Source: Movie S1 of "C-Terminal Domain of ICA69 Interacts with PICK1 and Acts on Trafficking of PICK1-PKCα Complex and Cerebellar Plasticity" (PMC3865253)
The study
The authors study PICK1, a protein that binds the kinase PKCα, and its partner ICA69. They express tagged, full-length or truncated versions in cultured HEK293T cells, test binding and follow where the proteins are in living cells after a drug that activates PKC; they also record synaptic plasticity in cerebellar Purkinje cells.

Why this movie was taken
It is the case with PICK1 and PKCα but no added ICA69, for comparison with cells that also express ICA69 or its fragments. Live 293T cells co-express GFP-PICK1 and mCherry-PKCα and, according to the matching figure, are treated with 2 µM TPA, a PKC agonist. It is a single-panel time-lapse confocal overlay; the colours are not stated but appear to be GFP in green and mCherry in red, so overlap looks yellow. Each frame is one optical slice about 4 µm deep. Frames are 3 min apart, with the clock printed at bottom right from 0 to 24 min. The exact moment of TPA addition relative to 0 min is not stated. Scale bar 10 µm.

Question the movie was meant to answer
Does the distribution of PICK1 and PKCα within the cells change during TPA treatment, and if so, where, when and do the two behave alike?

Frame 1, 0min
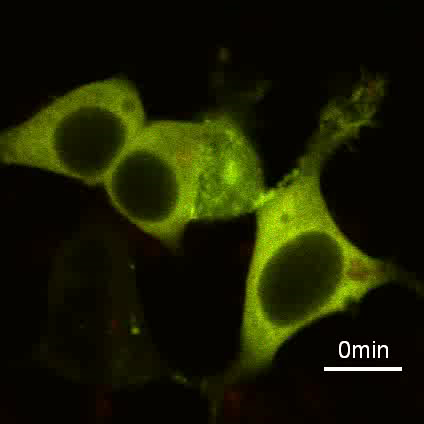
These HEK293T cells carry two partners in a kinase-targeting system, GFP-PICK1 and mCherry-PKCα. In other work, PICK1's PDZ domain grips the C-terminal tail of PKCα, though only weakly (about 14 µM; PMC4704001), while its BAR domain can bind curved membrane. Resting PKCα is folded shut and mostly cytosolic. TPA mimics diacylglycerol: it binds the C1 domains, opens the kinase and holds it on membrane, usually the plasma membrane. The experiment asks whether PICK1 travels with activated PKCα when no ICA69 has been added to compete for or retain it.

At 0 min the system looks largely unrecruited. In the three cells with clear nuclei, both proteins fill the cytoplasm almost evenly, the nuclei largely exclude them, and most free cell edges lack a sharp rim. This overlap shows that they share a compartment, not that they are bound. The mottled region between the central and right-hand nuclei, probably a separate cell, is relatively richer in PICK1, by roughly a tenth, with small puncta. Its one bright patch concentrates both signals alike, about 1.8-fold over its surroundings, so it may be PICK1 and bound PKCα on internal membranes or clustered by overexpression. Signal is also stronger where this region meets the right-hand cell, but overlapping or folded membranes could explain that, so it is not yet evidence of recruitment. A nearby cell expresses very little of either protein.

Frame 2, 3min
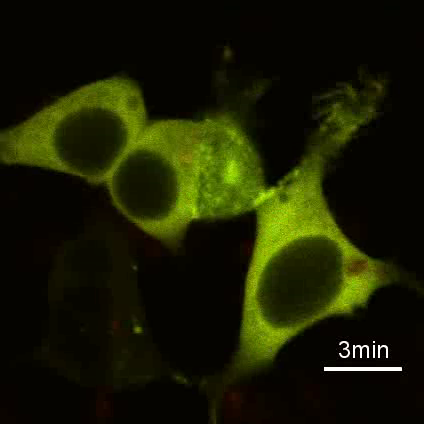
PICK1 and PKCα stay in the cytosol over these three minutes. In all three cells with clear nuclei, both proteins still fill the cytoplasm evenly up to free edges that show no sharp rim, and both remain largely excluded from the nuclei. TPA usually drives PKCα to membrane within minutes, so either the drug has not yet arrived or acted, or too little kinase has moved to show. Without the addition time, these cannot be separated.

The cells are alive and moving. The right-hand cell's branched protrusion rearranges its fine processes, probably by actin remodelling, which cells also do without PKC activation. The PICK1-rich puncta and bright patch in the mottled region persist, as does the bright contact with the right-hand cell, so these were present before any visible response. A spot in that cell's side process stays relatively mCherry-rich and PICK1-poor, perhaps a lysosome, where mCherry outlasts GFP in acid, rather than recruited kinase.

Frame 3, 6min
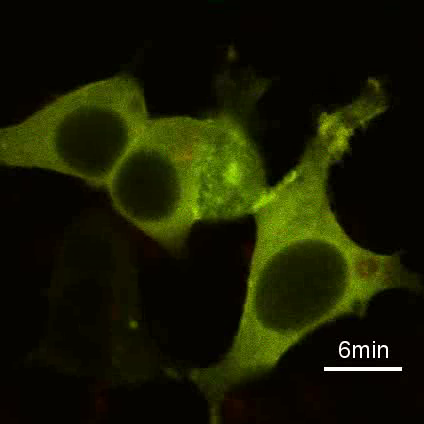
The first signs consistent with membrane recruitment appear, and where they do, PICK1 and PKCα appear together. Cytosolic signal falls by about a quarter in all three cells with clear nuclei, yet edges keep more of theirs: the contact between the left and central cells, though not yet a sharp line, rises from about 1.15 to 1.3 times the cytosol, and a faint rim shows along part of the right-hand cell's free left edge. That cell's bright border with the PICK1-rich region also becomes a longer, more continuous line. TPA-opened PKCα docking on the plasma membrane, with PICK1 carried along by its PDZ domain, would explain this. Bleaching alone fits less well, because the PICK1-rich region and the nuclei dim much less than the cytosol, but the right-hand nucleus looks about 7% larger, so flattening of the cell or a small focus shift may add to the loss.

The same cell reorganises its upper protrusion: the fine, brush-like processes have given way to a compact, ruffled extension with bright patches. Phorbol esters often drive actin ruffling in other cells, but folded membrane would also look bright. The mCherry-rich spot now resolves into rounded bodies, which fits vesicles such as lysosomes better than recruited kinase.

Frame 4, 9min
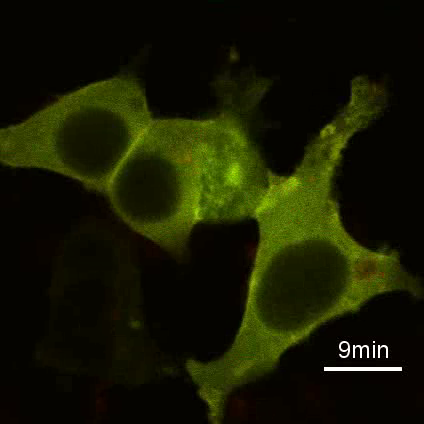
PICK1 and PKCα now appear to be moving together from cytosol to plasma membrane, and in more than one cell. A thin line carrying both proteins has formed between the left and central cells, where at 6 min their cytoplasms met without a distinct line. Fainter rims edge parts of all three cells, including the right-hand cell beside its nucleus, while their cytosol dims. Bleaching could add to the dimming but cannot draw a new line, and nuclear outlines changed little, so a focus shift is less likely to explain it. Probably TPA holds opened PKCα on membrane and PICK1 comes along through its PDZ domain. Contacts may show this early because two membranes lie side by side.

Much of both proteins remains cytosolic, so recruitment is partial. The PICK1-rich patch persists, suggesting a less mobile pool. The right-hand cell's upper ruffles smooth into a tapering extension, and its lower end spreads, consistent with continuing actin remodelling.

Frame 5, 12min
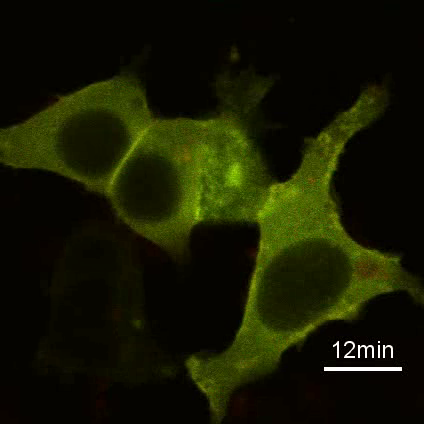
PICK1 and PKCα keep building up together at the plasma membrane, gradually rather than in a burst. The line between the left and central cells persists and stands out more against their cytosol. A similar line sharpens where the central cell meets the PICK1-rich region, and the right-hand cell's rim strengthens along its lower right edge. Persistence at the same sites favours stable docking over passing ruffles, as expected if TPA, which cells clear slowly, keeps PKCα's C1 domains in the membrane. No edge visibly gains one protein without the other, which fits PICK1 travelling bound to PKCα, though an overlay cannot prove binding.

Recruitment is still partial: both proteins fill the cytosol, and the bright PICK1 patch stays put. The right-hand cell's contact with the PICK1-rich region has become less bright and more rounded while its upper extension narrows, so membrane folding probably contributed to the earlier brightness there.

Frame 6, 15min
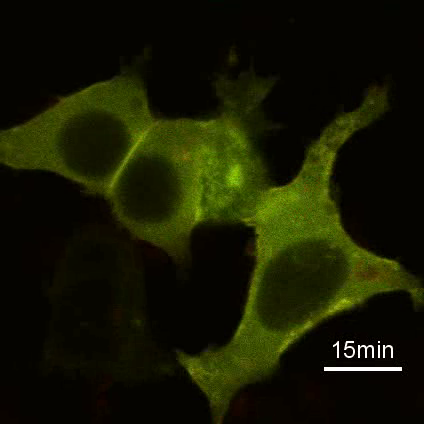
PICK1 and PKCα recruitment continues unevenly, with redistribution along the right-hand cell. Both proteins now form a tighter, more continuous band along its lower right edge beside the nucleus, with one especially bright patch. This edge touches no labelled neighbour, so a double membrane at a cell contact cannot explain it. Probably TPA-opened PKCα is docked there with PICK1 bound. However, the small fringe outside this edge at 12 min has drawn in, and the band's average over cytosol barely changes while its brightest parts rise, so gathered membrane may account for much of the gain, especially the patch.

On the opposite, left free edge, the rim built by 12 min weakens from about 1.2 times the cytosol to about the cytosol's own level. Local enrichment can therefore fall as well as rise, or the slice now meets that edge differently.

The line between the left and central cells persists with little further gain, as stable docking would predict. The right-hand cell loses its bright margin against the PICK1-rich region, keeping only thin strands at the lower corner, which supports membrane folding as a contributor there. Much of both proteins remains cytosolic, and the bright patch still does not redistribute.

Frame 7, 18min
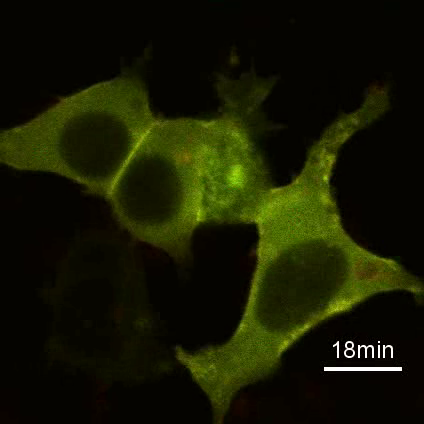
PICK1 and PKCα hold their shared place at the plasma membrane, and recruitment looks close to a plateau rather than accelerating. The line between the left and central cells persists with little change, as does the band along the right-hand cell's lower right edge. That edge barely moved over these three minutes, so its lasting signal fits stable docking better than a passing ruffle, although its bright patch could still be gathered membrane.

The clearest change is at the base of the right-hand cell's upper extension, where small bright spots carrying both proteins now stand out along one side. Membrane folding as the extension narrows is a likely cause; clustering or early internalisation of the complex is possible, but one slice cannot tell. The thin strands joining this cell's corner to the PICK1-rich region are no longer distinct.

Both proteins remain abundant in the cytosol, and the bright PICK1 patch stays put, so it still behaves as a separate, less responsive pool.

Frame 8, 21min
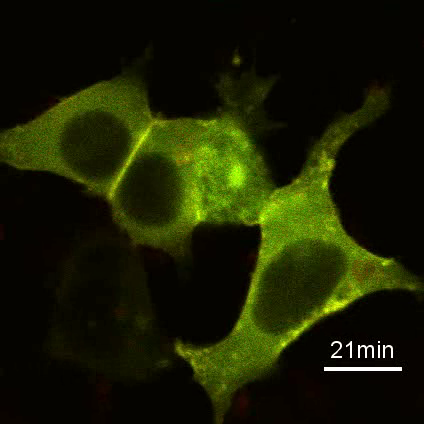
PICK1 and PKCα gain further on membrane at the left-central contact and the right-hand cell's lower right band. Most of the image brightens at this step: right-hand cytosol rises by about a quarter to a third, the PICK1-rich region similarly and even the nuclei somewhat, with coarser grain, so an imaging change, in focus or detection, probably lifts all signals. Measured against cytosol, the contact still climbs from about 1.9 to 2.3-fold and the band by about a tenth, whereas the right-hand cell's left rim brightens only in step with its cytosol. Docking therefore probably continues, but less than the brightness suggests.

Both proteins rise at the contact, PKCα slightly more (about 2.5-fold over cytosol against 2.1-fold for PICK1), as expected if TPA anchors the kinase and PICK1 follows through partial or reversible binding; the imaging step limits this comparison. The bright patch still does not disperse.

A dark, rounded space, roughly 2 µm across, now shows in the cytoplasm just inside the right-hand cell's brightest edge. It may be a vacuole or macropinosome: in HeLa cells expressing PKCγ, TPA promotes macropinocytosis (PMC3978357). A gap between membrane folds is also possible. The spots at the base of its upper extension have become larger clumps, keeping folding or clustering possible.

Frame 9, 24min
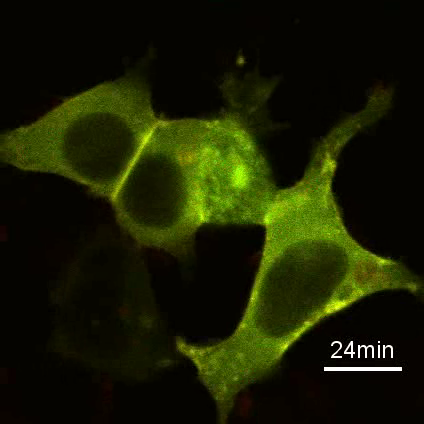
PICK1 and PKCα remain together at the plasma membrane with no clear further gain. The left-central contact stays about 2.3 times brighter than cytosol. The right-hand cell's lower right band also persists, as does its left rim, whose small bright spots, perhaps clustered complex or tiny folds, stand out a little more although the rim's average does not rise. The clearest change is mechanical: the central cell draws in its lower tail, the left and central cells shift by about half a micrometre, and their contact, still faintly bowed at 21 min, becomes almost straight, probably as tension across it changes. The dark space inside the lower right band remains, so it outlasts a passing ruffle but is still unidentified.

Over 24 min, both proteins went from nearly even cytosol to shared enrichment at contacts and some free edges, first hinted at by 6 min and clearer from 9 min. The simplest explanation is that TPA holds opened PKCα on membrane and PICK1 accompanies it. Recruitment stays partial: much of both proteins remains cytosolic, and the bright patch in the PICK1-rich region never disperses. Whether ICA69 alters this needs the companion movies.

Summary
PICK1's PDZ domain is known to bind PKCα's C-terminal tail. TPA opens PKCα and holds its C1 domains on membrane, so bound PICK1 can be carried along. At 0-3 min both proteins filled the cytosol almost evenly, largely outside the nuclei, and most free edges lacked a rim. At 6 min cytosolic signal fell by about a quarter and the first hints of shared membrane enrichment came. From 9 min a line carrying both proteins formed between the left and central cells; relative to cytosol it rose from about 1.2-fold at the start to 1.7 at 9 min, 1.9 at 18 min and 2.3 at 21-24 min. The right-hand cell's lower right free edge gained signal from 9 min and held a clear band by 15 min, whereas its left rim peaked at 9-12 min and then weakened. At 21 min the cells brightened broadly, probably from an imaging change, so only part of that late gain is recruitment. Recruitment was gradual, uneven and partial: much of both proteins stayed cytosolic, and a bright patch in a PICK1-rich region never dispersed. Meanwhile the right-hand cell's brush-like upper protrusion became a smooth, tapering extension, probably through actin remodelling.

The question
Yes, the distribution changes: PICK1 and PKCα both become enriched at the plasma membrane, at cell contacts and some free edges. The change is first suggested at 6 min, clearer from 9 min and strongest at the main contact at 21-24 min; comparing 0, 12 and 24 min shows it best. There the two behave alike in place and time, neither visibly leading at 3 min resolution, with PKCα slightly more concentrated than PICK1. Elsewhere one region stays about a tenth richer in PICK1, and rounded bodies stay mCherry-rich.

The companion movie with an ICA69 fragment supports this reading: PKCα forms rims by about 6-9 min while PICK1 and the fragment stay cytosolic in the cell compared, so the kinase can reach membrane without PICK1, and PICK1's rim here is not forced by cell shape.

The movie answers where and roughly when clearly, but likeness only partly, because an overlay cannot prove binding and its colour detail is coarser than these thin rims. Delay after TPA is unknown, and without an untreated control, TPA's causal role remains an inference.

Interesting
1. The bright patch and puncta persist from 0 to 24 min, and the patch concentrates PKCα signal as much as PICK1. They could be complexes held on internal membranes by PICK1's BAR domain, or overexpression aggregates. Persistence is clear; identity is uncertain. Photobleaching recovery, organelle markers, a BAR mutant and lower expression would test this.

2. The contact between the left and central cells gains both proteins early, and its gently bowed boundary straightens mainly after 18 min, well after the line forms. Two adjacent membranes may simply double the signal, or contacts may favour docking; tension may rise later as the central cell draws in its tail. I am confident of the straightening but not the cause. A membrane dye for normalisation, mixing expressing with non-expressing cells, and laser cutting of the contact would help.

3. A dark, rounded space appears inside the right-hand cell's brightest edge at 21 min and remains at 24 min. It may be a macropinosome or vacuole near active PKCα, as TPA promotes macropinocytosis in HeLa cells expressing PKCγ (PMC3978357), or a gap between folds. Confidence is low, with one cell and one slice. Fluorescent dextran uptake, z-stacks and a PKC inhibitor would distinguish these.

